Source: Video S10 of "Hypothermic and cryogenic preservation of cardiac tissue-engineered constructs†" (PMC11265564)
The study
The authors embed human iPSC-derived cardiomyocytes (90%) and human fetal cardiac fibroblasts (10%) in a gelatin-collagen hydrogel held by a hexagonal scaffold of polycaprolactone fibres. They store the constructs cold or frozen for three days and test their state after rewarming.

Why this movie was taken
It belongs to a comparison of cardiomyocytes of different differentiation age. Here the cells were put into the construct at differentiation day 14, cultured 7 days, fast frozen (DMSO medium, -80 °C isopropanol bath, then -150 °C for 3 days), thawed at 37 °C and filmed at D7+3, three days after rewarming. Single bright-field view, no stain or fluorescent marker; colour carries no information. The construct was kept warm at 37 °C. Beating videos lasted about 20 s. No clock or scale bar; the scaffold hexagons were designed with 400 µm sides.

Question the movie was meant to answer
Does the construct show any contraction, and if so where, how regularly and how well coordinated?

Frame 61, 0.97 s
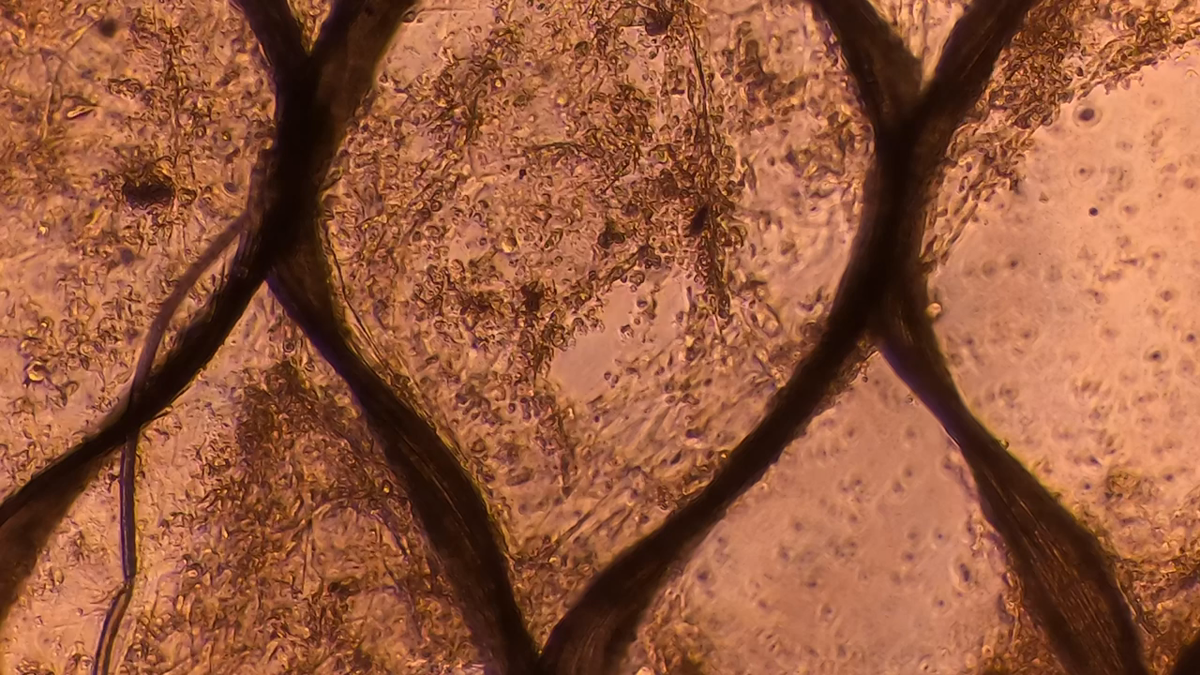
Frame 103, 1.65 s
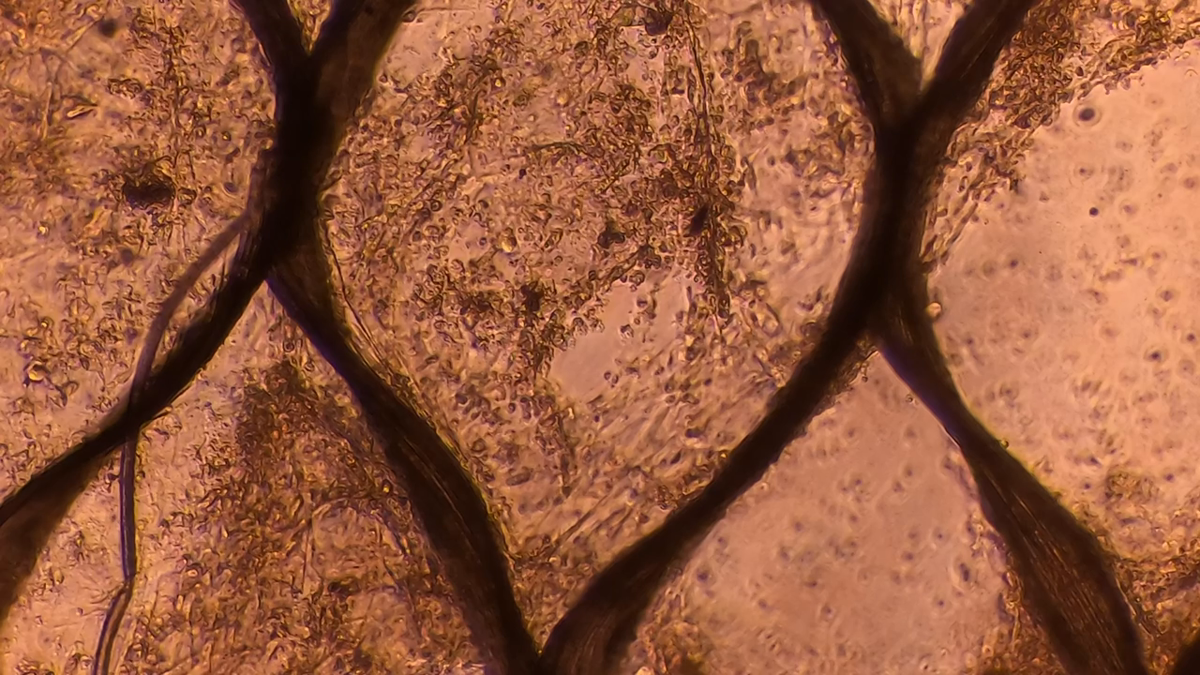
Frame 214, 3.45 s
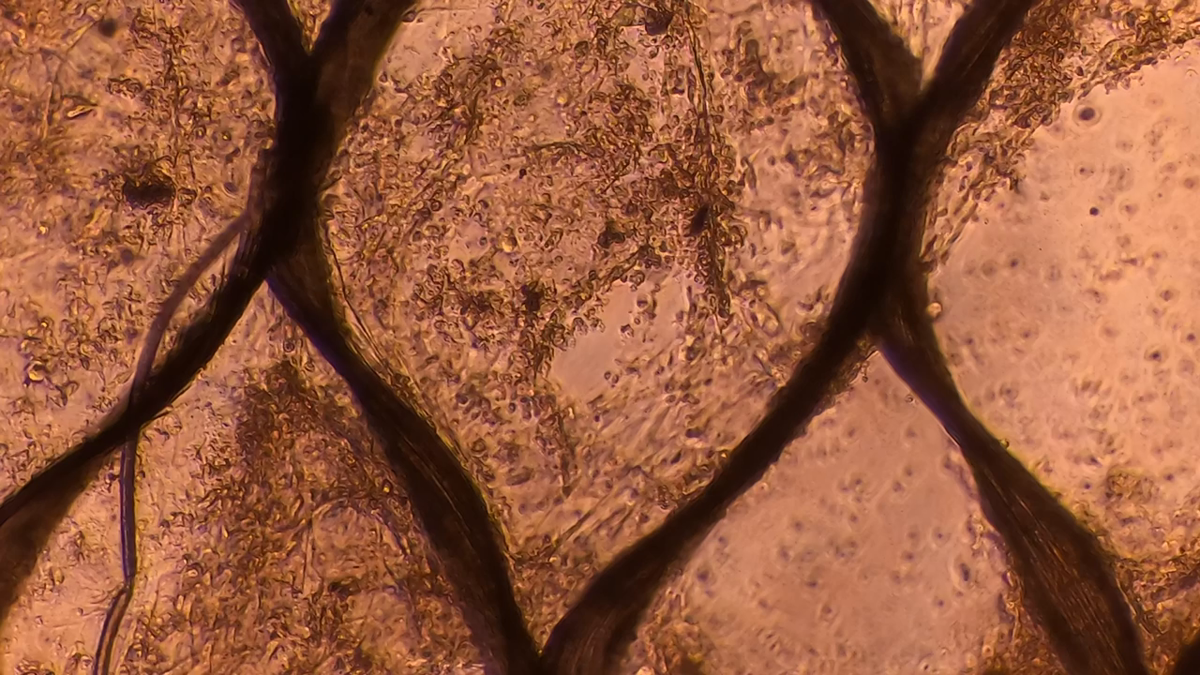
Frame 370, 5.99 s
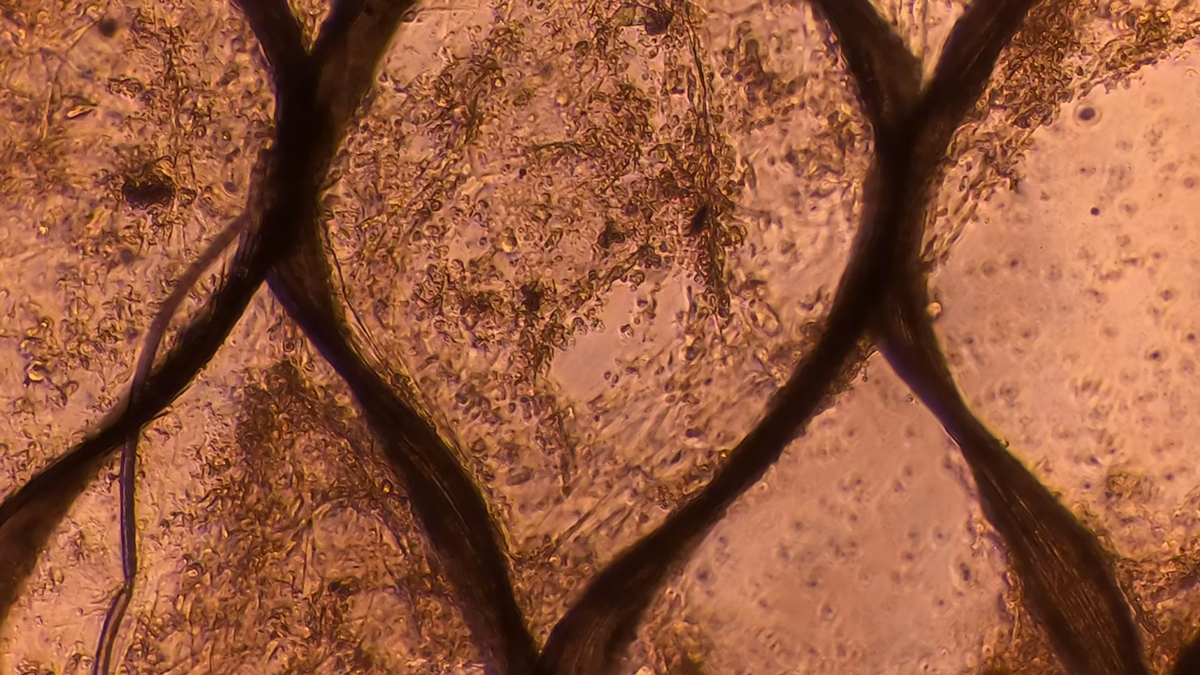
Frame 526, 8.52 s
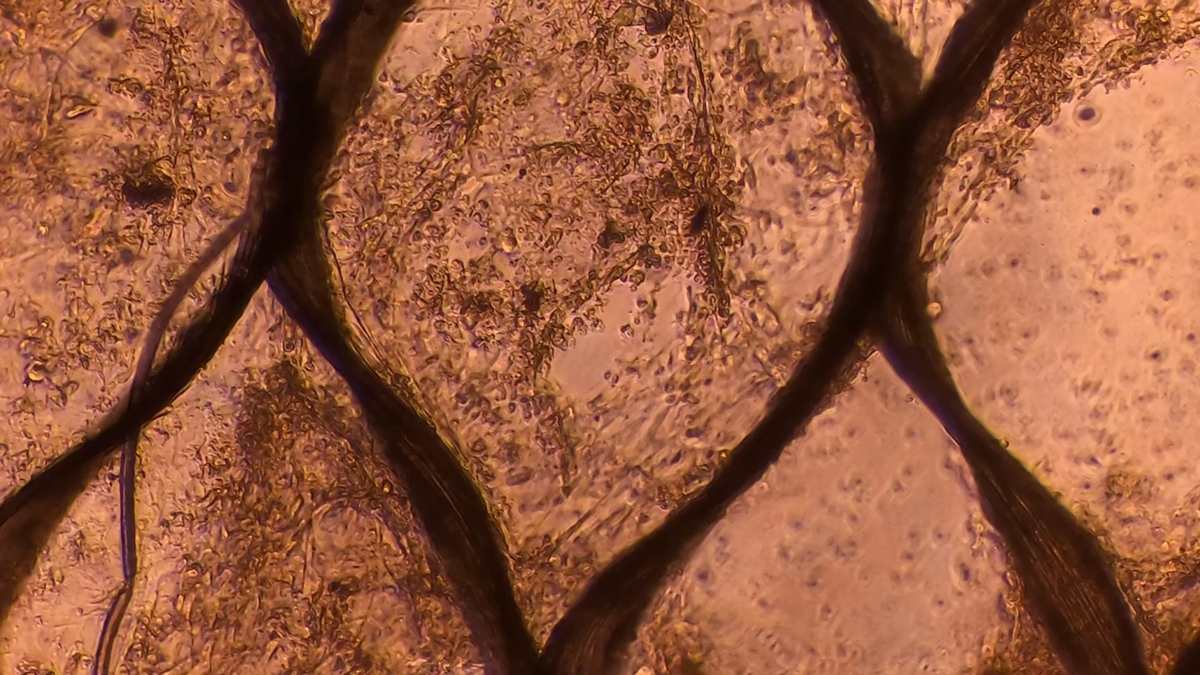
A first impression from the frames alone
Three separate pacemakers beat independently in one construct, two of them in a continuous-looking cell network. From the tracked motion in the notes, three islands contract repeatedly by about half a micrometre at about 25, 17 and 30 beats per minute, with no fixed order. At 10.65 and 15.3 s the strut-side island fires while the gap-side island stays at rest, although both lie in the same crowded compartment. In well-coupled heart muscle the faster site would capture the slower one. The inference is that excitation is blocked within roughly 100-300 µm, by lost gap junctions, dead cells, fibroblasts or too few myocytes. The movie cannot say which.

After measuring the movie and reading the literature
Thawed heart patch beats in separate, unsynchronised islands
In one movie of a frozen-and-thawed heart-tissue patch, at least four small groups of cells twitch at different rates with no fixed order, the patchy beating the authors describe in words, although their graph plots zero beats for the group this movie is listed under.

What cannot be shown comes first. This is one 20-second bright-field movie. It contains no calcium, voltage, pacing or staining of the field, so neither conduction nor its cause is tested. My first test for hidden locking turned out to be weak: given artificial locked beats, it missed most of them.

What is seen is clear. Four groups of cells twitch repeatedly: gap-side at 17.4 beats per minute, left strut at 25.3, left edge at 29.6, and one beside the right strut at 34.1 that the first reader missed. Each movement is 0.25-0.40 pixel, roughly 0.2-0.35 micrometre.

The two central groups keep no fixed order. The delay from a left-strut beat to the next gap-side beat ranges from 0.19 to 2.04 s, and the locking index is 0.25 against 0.84-0.99 for artificial locked beats. In 5 of 6 left-strut beats that met a resting gap-side group, no response followed within 0.3 s. Only three came more than two seconds after that group's own last beat: two failed, at 10.70 and 15.32 s, and one was followed at 0.19 s, which may be chance or one conducted beat. Some tissue between them moves with both groups beyond a shifted null (351 patches against at most 91). Force therefore reaches shared material; a regular trigger does not appear to.

Surviving clusters without an effective myocyte bridge is the simplest reading. It is an inference, supported by fewer troponin-positive cells, mixed live and dead cells in d21 frozen tissue and separate calcium sites in a sister movie. Different depths, connexin loss and fibroblasts stay open. Freezing is not established as the cause: most site pairs were unlocked in the movie listed as unpreserved d21 control (54 of 66), and about half in the d14 movie before preservation (24 of 45). The d14 control was locked in 10 of 10 pairs, though mostly along one strut.

The source paper is the nearest known account. It reports patchy unsynchronised clusters, irregular or absent d14 beating and no calcium propagation between clusters. Independent beating of unconnected myocytes is long known.

What is left is a discrepancy. Figure 3F plots every d14 fast-frozen construct at zero, while the one movie listed for that group has four active foci. Weak twitching may have been scored as zero, the construct may not have been plotted, or the video may be swapped. Interest is low.

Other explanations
- Intermittent conduction between the two central islands (for example 3:2): index 0.25 against 0.84-0.99 for synthetic locking, and delays of 0.19-2.04 s, but one beat did follow at 0.19 s and the record is 20 s. About 12%.
- Excitation crosses without visible contraction: the gap island moves fully on its own beats and stays at -0.02 of its amplitude at 10.70 and 15.32 s. Under 5%, not directly tested.
- Refractoriness instead of block: explains failures at 5.88 and 12.98 s and perhaps 3.5 and 17.65 s (0.5-1.0 s after its own beat), but not 10.70 and 15.32 s (more than 2 s).
- Islands at different depths, touching only in projection: not excluded; about 25%, compatible with the best explanation.
- Specific connexin loss, or fibroblasts as insulator or sink: untested.
- Shake, codec or focus artefact: under 1%.
- Movie label: s009 gives 54.7 bpm, near a plotted d14 CTRL point of about 54, supporting file order. Swap of s011 about 10%. The s012 label matters equally for the control argument.

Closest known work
- PMC11265564 (source, passages and figures opened) is the nearest: same phenomenon in words and calcium; it gives no per-island rates and plots zero for this group. New here: four foci timed in one movie, and the mismatch with Fig. 3F.
- PMC517946 (passages opened): isolated rat myocytes beat independently and synchronise within 90 min of contact; same principle, no gel or freezing.
- PMC3123623 (abstract and introduction passages): fibroblast bridges slow propagation and sometimes lose synchrony; designed chip.
- PMC13271624 (passages opened): connexin-43 vesicles improve synchrony in hiPSC-CMs; no freezing.
- PMC12800097 (passages opened): thawed hiPSC-CM aggregates, spontaneous and paced beating; no block between clusters in passages read.
- PMC13328489 (passages opened): frozen versus fresh hiPSC-CMs measured singly under pacing; no multicellular coupling.

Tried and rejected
Small-integer locking tested with shuffled intervals: the test proved underpowered on synthetic locked beats, so its p values were withdrawn as evidence. Event-averaged overlap: contaminated by neighbouring beats, replaced by regression. Codec period and drifting particles: rejected as sources of the beats. Absolute rates in s012 depend on an assumed 60 fps (41 s file although the paper says 20 s videos) and could be off twofold; relative rates are unaffected. A folder 'other9', present on disk without my opening it, is not counted. Searches found no closer account in titles and abstracts.

